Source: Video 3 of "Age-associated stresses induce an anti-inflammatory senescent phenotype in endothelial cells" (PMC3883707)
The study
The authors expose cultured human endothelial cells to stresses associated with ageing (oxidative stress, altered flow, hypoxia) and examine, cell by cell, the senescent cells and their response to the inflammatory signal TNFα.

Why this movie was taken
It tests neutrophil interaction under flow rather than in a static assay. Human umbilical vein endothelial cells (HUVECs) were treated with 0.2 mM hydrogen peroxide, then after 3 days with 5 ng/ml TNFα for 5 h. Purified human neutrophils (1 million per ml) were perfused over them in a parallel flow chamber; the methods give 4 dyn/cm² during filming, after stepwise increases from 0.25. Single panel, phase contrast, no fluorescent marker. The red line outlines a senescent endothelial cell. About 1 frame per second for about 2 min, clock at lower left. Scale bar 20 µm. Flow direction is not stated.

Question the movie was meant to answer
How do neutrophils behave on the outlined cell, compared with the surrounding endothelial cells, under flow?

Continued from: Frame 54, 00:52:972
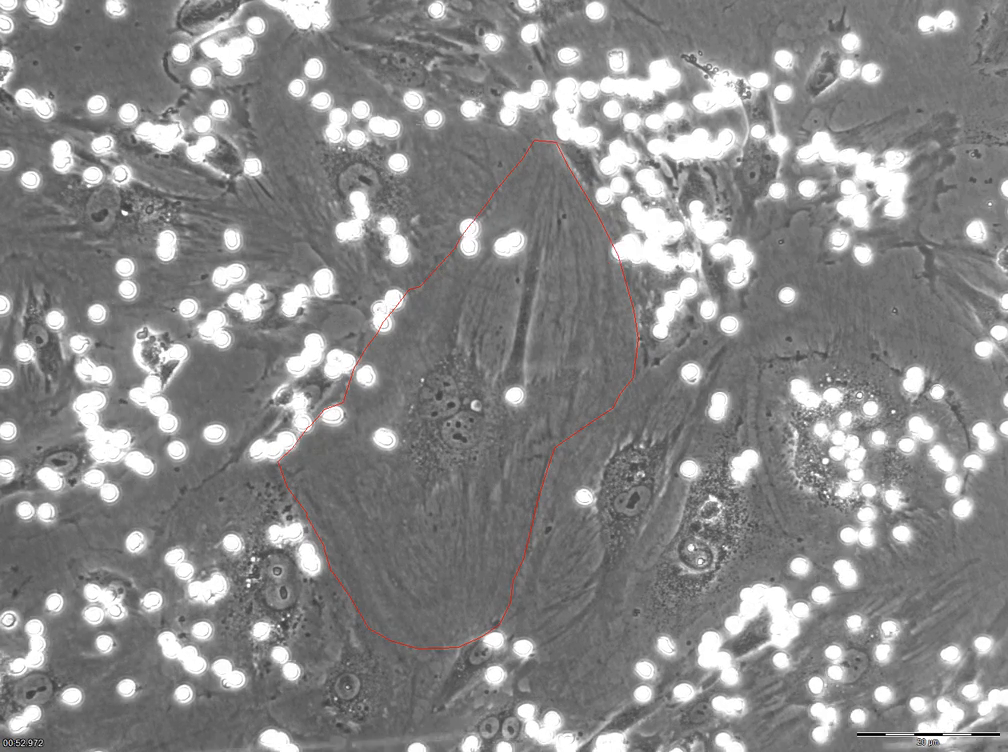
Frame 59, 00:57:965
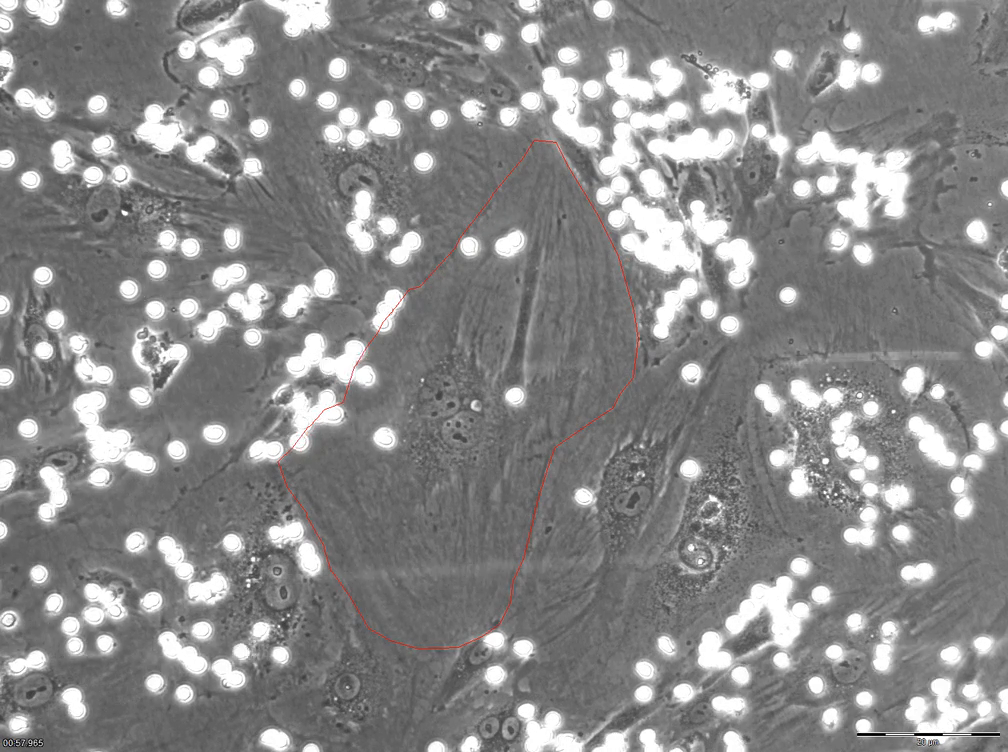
The outlined cell gains no lasting neutrophil, while neighbouring endothelium still delivers, slows and collects them. At its upstream rim near the narrow tip, one of two touching neutrophils creeps inward for about two seconds while its partner stays. It then appears, slightly blurred by its own motion, on the interior beside the arrested pair, and a second later a neutrophil sits among the crowd just past the downstream border, about six diameters on. This is probably the same cell, released by the outlined surface and caught beyond it, where it then barely moves. The two partners differed in adhesion even at the rim, probably in integrin grip. The pair and the other long-standing interior neutrophils hold.

Upstream, a short string loses its members over about four seconds. The rim groups thicken slightly, probably with some of them.

On the sparsely covered downstream neighbour, what are probably the travelling doublets roll only about 2.5 diameters in five seconds, reaching the edge of the spread, granular, neutrophil-studded cell. Slow rolling there supports denser or longer-lasting selectin bonds than on the outlined cell.

A short, bright streak below the nuclei is probably a free neutrophil passing near the surface without stopping.

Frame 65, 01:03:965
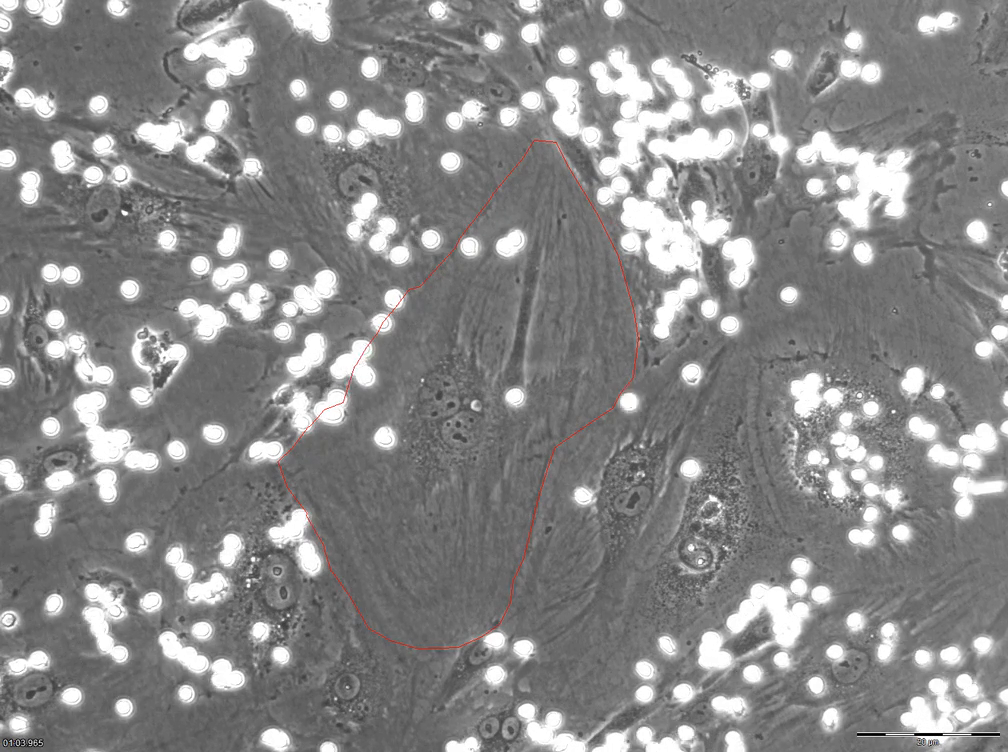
The outlined cell can sustain rolling across its interior, but not slow it into arrest. For the first time one neutrophil can be followed through most of a crossing. It probably broke from the upstream corner of the rim, covering about five diameters in its first second to a place beyond an arrested neutrophil. It then passes the nuclei and the arrested cell beside them at two to three diameters per second, and covers nearly four more to reach the downstream border about four seconds after it first appears. It stays sharp, whereas free cells streak, so it is probably tethered by short-lived selectin bonds.

Rollers on the upstream endothelium cover only about one to two diameters in all six seconds. The gap suggests weaker or sparser tethering on the outlined cell, perhaps leaving too little time for chemokine signals to engage integrins, though neutrophils themselves may also differ.

The pair and other long-standing interior neutrophils hold. Downstream, the slow group advances about two diameters onto the neutrophil-studded cell, so rolling continues there, and that cell's spread shape does not stop it supporting slow contacts.

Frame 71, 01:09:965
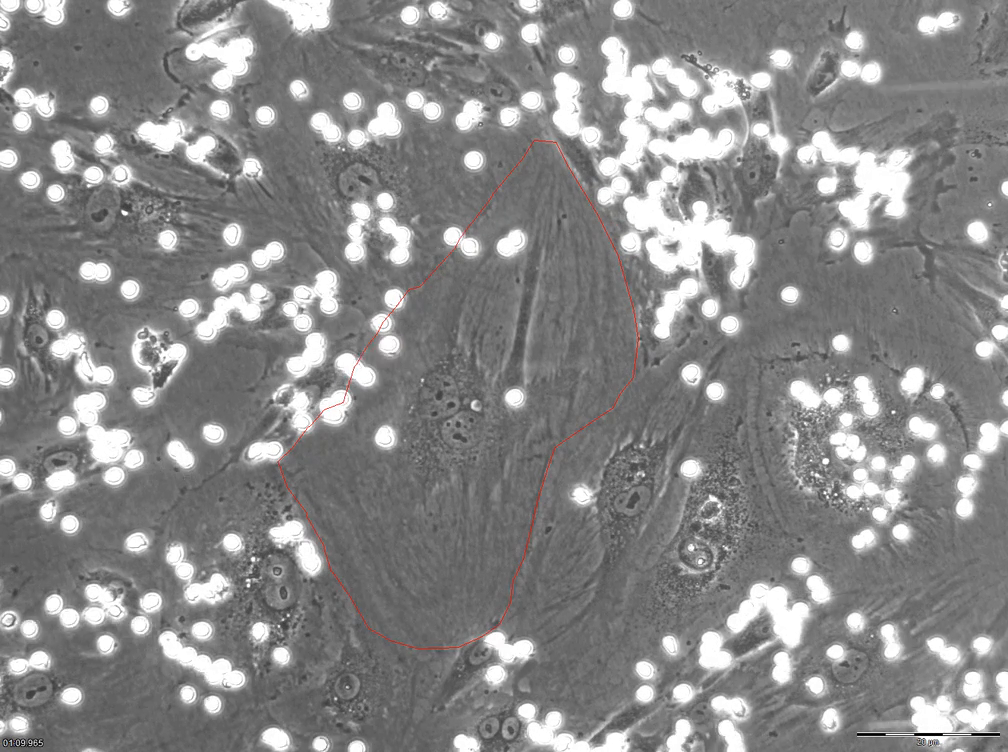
The crossing neutrophil slows sharply once it leaves the outlined cell, pointing to the endothelium beneath it as the source of the speed difference. It had covered two to four diameters per second there, nearly four in the second that brought it to the border. What is probably the same neutrophil now covers 1.5 diameters in its first second on the downstream neighbour, then about half a diameter per second, passing close to a stationary one without being held. My caveat that neutrophils themselves may differ therefore weakens for this cell, and denser or longer-lasting bonds on the neighbour become more likely.

The outlined cell's weak tethering is not uniform, however. At its upstream margin, one neutrophil separates from the rim group and creeps inward by little more than one diameter, so slow rolling is possible just inside the border. Another reaches the border near the narrow tip at a similar pace.

No fast crossing is seen this time, and the interior gains no arrested neutrophil. The pair and the other long-standing cells hold, while a long, faint trail over the interior is probably a neutrophil in free flow.

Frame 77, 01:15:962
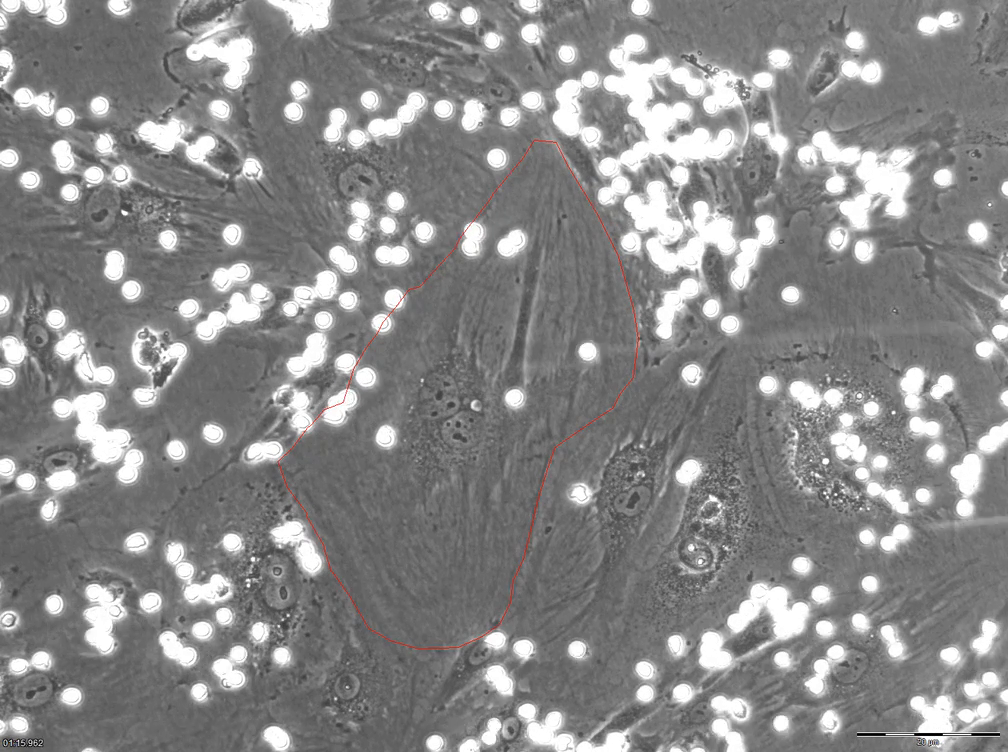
The contrast between the outlined cell and its downstream neighbour now repeats in a second neutrophil: it rolls fast over the outlined cell without being held. It appears just inside the upstream margin beside a stationary neutrophil, and about 5.5 diameters on, above the nuclei, a second later. It then passes the arrested neutrophil beside them, about two diameters away from it. It is still sharp, covers 2 to 2.7 diameters per second in the last two seconds, and is now nearing the downstream border. Meanwhile, the earlier crosser rolls less than three diameters over the neighbour in all six seconds. Two neutrophils showing similar speeds on the outlined cell point further to sparse or short-lived tethering there.

The neutrophil that had crept just inside the upstream margin speeds up to nearly two diameters in a second, then is lost from the interior, so slow rolling at the rim did not become arrest. Near the narrow tip, another advances about one diameter and comes to rest against a neutrophil already at the border, where contact may help slow it. The pair and other long-standing interior neutrophils hold, probably by integrins.

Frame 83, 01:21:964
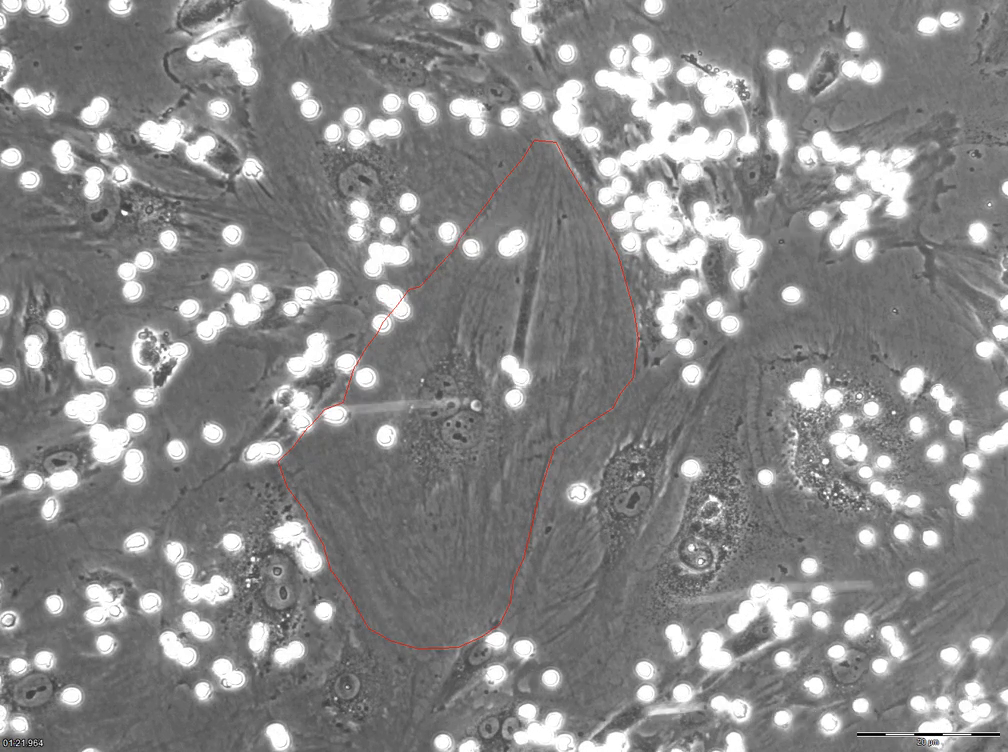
The second crossing neutrophil now repeats the slowdown too: it covered about 2.5 diameters in its last second on the outlined cell, then only about as far over the downstream neighbour in the next five. This strengthens the case that the endothelium sets the speed, probably through denser or longer-lasting selectin bonds beyond the border, though nearby stationary neutrophils may also slow it.

The rest at the rim near the narrow tip was brief. One of the two touching neutrophils there leaves, probably appears against the arrested pair a second later and is over three diameters further on the next second. It is then caught just past the downstream border, where it slows at once to about a fifth of a diameter per second before quite touching the crowd, so collision alone does not explain its capture.

A doublet, probably released from the thinned upstream rim group, passes above the nuclei and turns as it slows from roughly 2.5 to just over one diameter per second. It now touches the arrested neutrophil beyond the nuclei. Earlier contacts of this kind failed to retain visitors, so arrest is not yet shown. The pair and other long-standing interior neutrophils hold.

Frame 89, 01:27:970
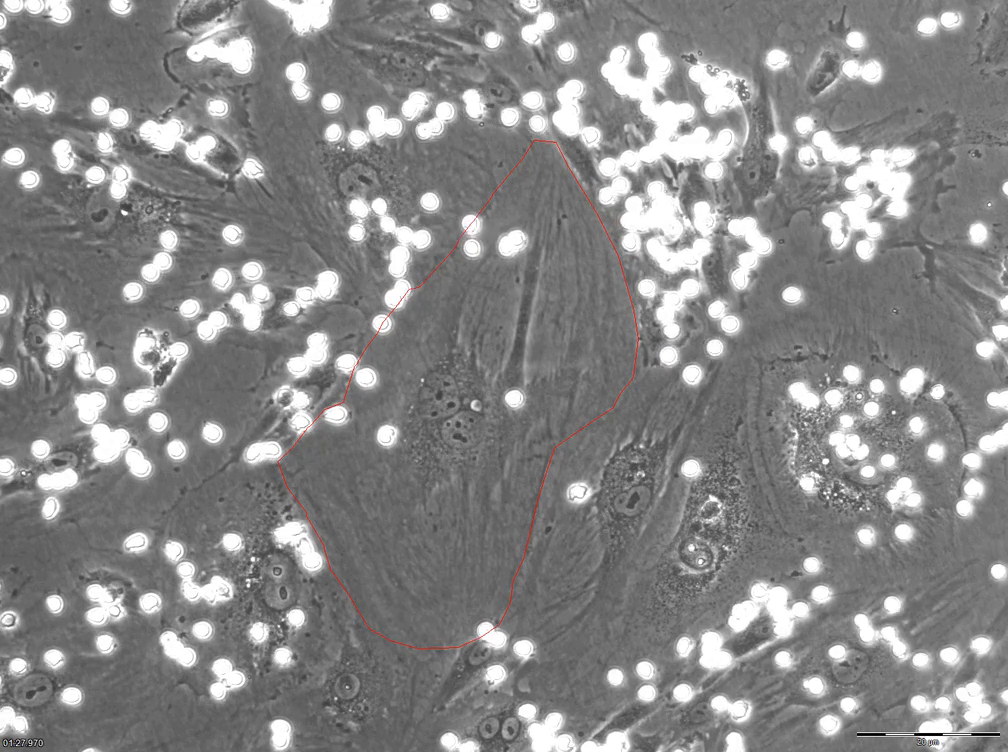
The doublet touching the arrested neutrophil was only delayed: it breaks into two rollers, leaving the arrested cell behind. The leader covers about three diameters per second on the outlined cell and the follower roughly 1.5 to 3, so neutrophils on nearly the same surface can differ in their tethers. Both then average about one diameter per second or less on the downstream neighbour, repeating the slowdown, though contact with neighbouring neutrophils may contribute.

A sharper contrast comes from a neutrophil probably released from the upstream rim. It appears slightly blurred on the bare interior, covers five to six diameters per second, and is at the downstream border a second later. There it shifts by less than one diameter in three seconds. The outlined cell probably barely tethered it, whereas the neighbour or the adjacent crowd caught it.

The outlined cell is not uniformly slippery, however. Along its lower edge, away from the main traffic, a neutrophil covers about two diameters in one second, then creeps at about 0.4 per second just inside the margin, next to a resident that may help slow it.

At the rim near the narrow tip, one neutrophil creeps about one diameter onto the border. The arrested pair and other long-standing interior neutrophils hold, and none is added.

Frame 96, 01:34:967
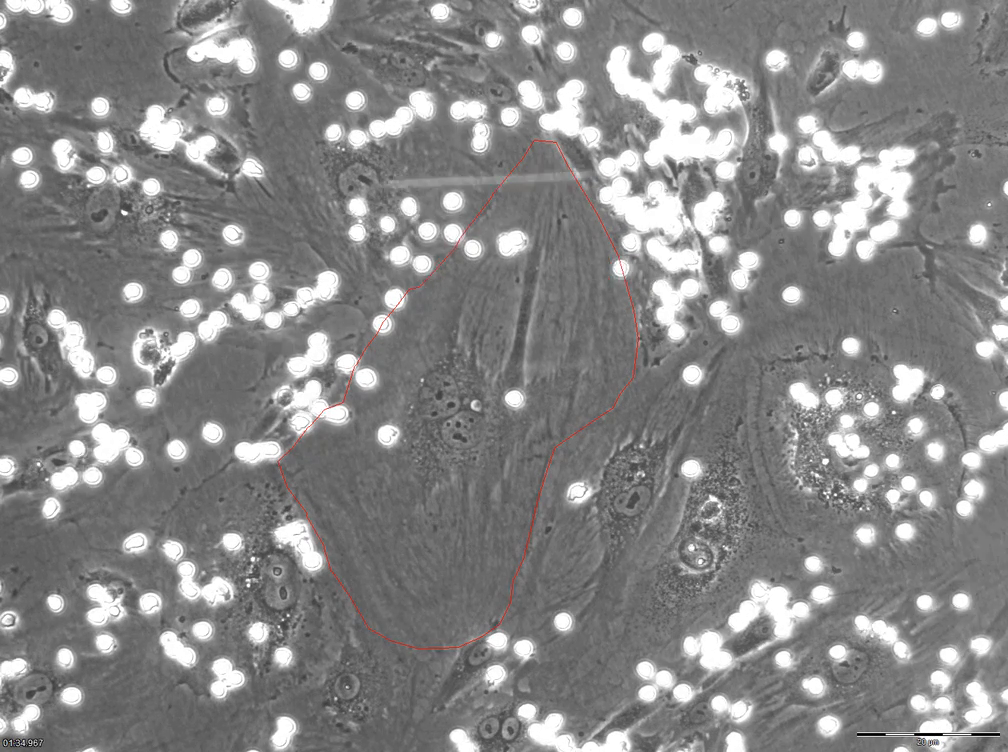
The outlined cell's rim and interior now give one neutrophil sharply different speeds. It peels off the upstream border group and creeps just inside the margin at about half a diameter per second. What is probably the same neutrophil then passes the arrested pair and reaches the downstream border, covering nearly five diameters in each of two successive seconds. It stays sharp, whereas a free neutrophil nearby smears into a streak about ten diameters long within one exposure, so the crosser is probably still touching the surface, held only by brief selectin tethers. The rim may offer denser ligand, or neighbouring neutrophils and the adjacent endothelium may help hold cells there.

A second neutrophil on the rim near the narrow tip creeps inward, speeds up, then leaves the interior as one arrives at the crowd just past the downstream border, about five diameters on. The slow visitor on the lower edge also passes onto the neighbour. By contrast, rollers on the upstream endothelium advance just over one diameter in seven seconds, and one on the downstream neighbour moves about half a diameter per second. The pair and other long-standing interior neutrophils hold, with none added.

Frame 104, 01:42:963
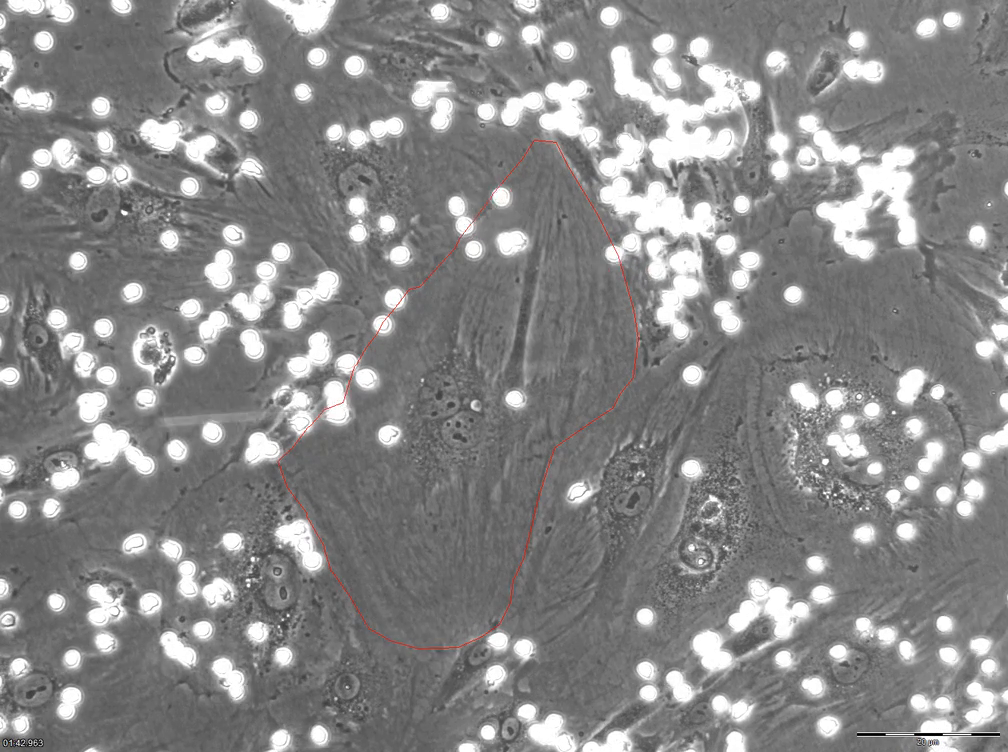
The outlined cell loses neutrophils where its neighbour's slow rolling hands over to it. Near the narrow tip, a loose group of five creeps over the upstream endothelium toward the border at only about a quarter of a diameter per second, past stationary cells that do not move. Two reach the border and touch an arrested neutrophil there, then both are gone within about a second. One is probably the visitor that appears against the downstream side of the pair, then about four diameters further on a second later, on the downstream margin. The other is not seen again. This change of pace at the border again suggests that tethers are sparser or shorter-lived on the outlined cell.

The other three are still at or approaching the border, so the rim can hold slow rollers for seconds. On the downstream neighbour, one neutrophil rolls steadily, about four diameters in eight seconds. The pair and other long-standing interior neutrophils hold, probably by integrins, and no visitor has yet joined them in arrest.

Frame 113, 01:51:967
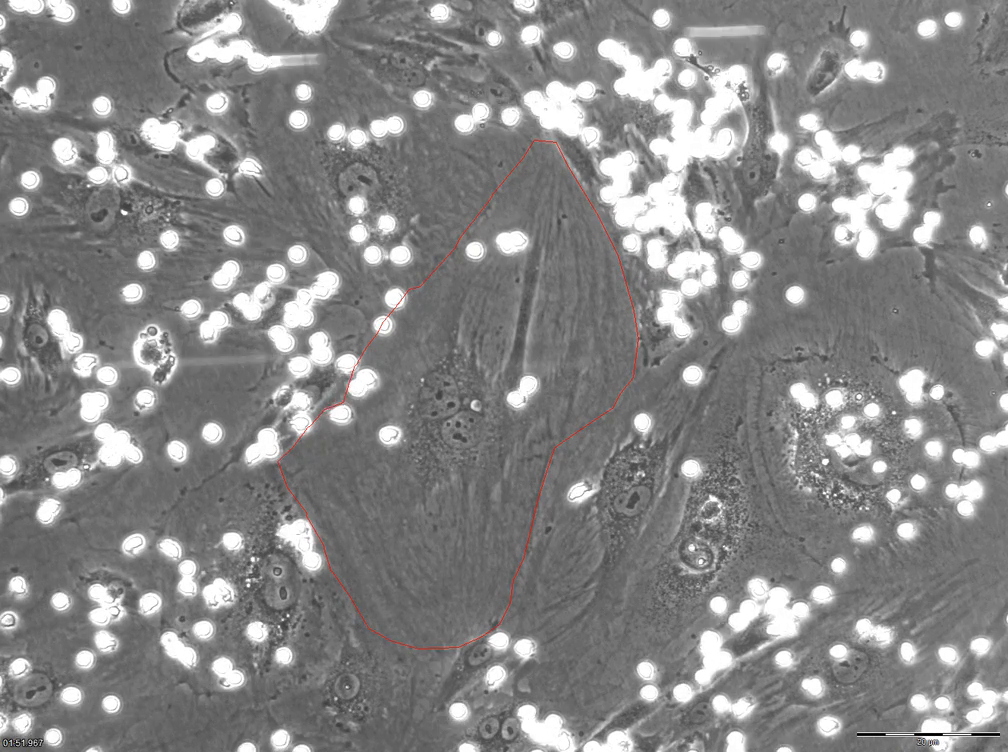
The outlined cell lets all three slow rollers from its upstream neighbour cross and keeps none. The leader moves about two diameters inside the margin in a second, then leaves the interior as one arrives at the downstream crowd, about three diameters on. The other two creep roughly one diameter to the rim, wait there touching for about a second, then part: one is nearly four diameters across the interior a second later while its partner has moved less than one. A second after that both have left, and a neutrophil sits at the downstream border. The margin again holds cells briefly without converting rolling into firm adhesion.

Two others, probably released from the upstream corner group, cross the interior. One touches the arrested neutrophil upstream of the nuclei, then passes below the nuclei at a steady 3.5 to four diameters per second to the downstream border. On the neighbour it drops to about 1.4, then below one, the clearest change of pace so far. The second slows from about 2.2 to little more than one diameter per second and now touches the arrested neutrophil beside the nuclei; earlier contacts like this were temporary.

On the upstream endothelium, one neutrophil rolls steadily at only half a diameter per second. The pair and other long-standing interior neutrophils hold.

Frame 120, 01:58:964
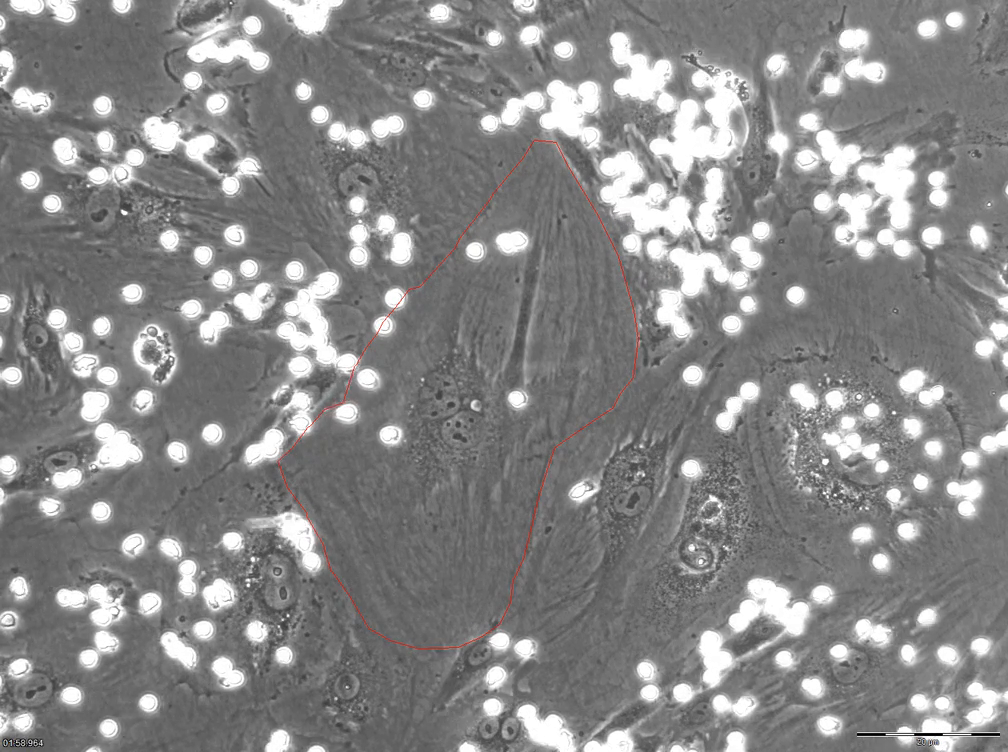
The outlined cell releases its last visitor, and the downstream neighbour again slows what it receives. The neutrophil touching the arrested one beside the nuclei leaves within about a second, as earlier contacts did. A touching pair appears just past the downstream border at the same time. One member is probably that visitor, which would have covered about six diameters in a second; the other's route is unseen. On the neighbour the pair drops to about 1.5 diameters per second, joins a slow roller, and the three roll on together at roughly 0.7, leaving a stationary neutrophil behind.

The long-standing interior neutrophils hold. Over two minutes none of the visitors was seen to join them, so this surface permits arrest but rarely converts contact into it. Sparse or short-lived selectin tethers remain a likely cause, but little available ICAM-1 could act the same way, because in other work LFA-1 on neutrophils binding ICAM-1 also slows rolling (PMC9025114). Unstained cells cannot exclude a thicker glycocalyx or weak chemokine presentation, and crowded neutrophils may shelter one another from shear on the neighbours. This is also only one senescent cell.

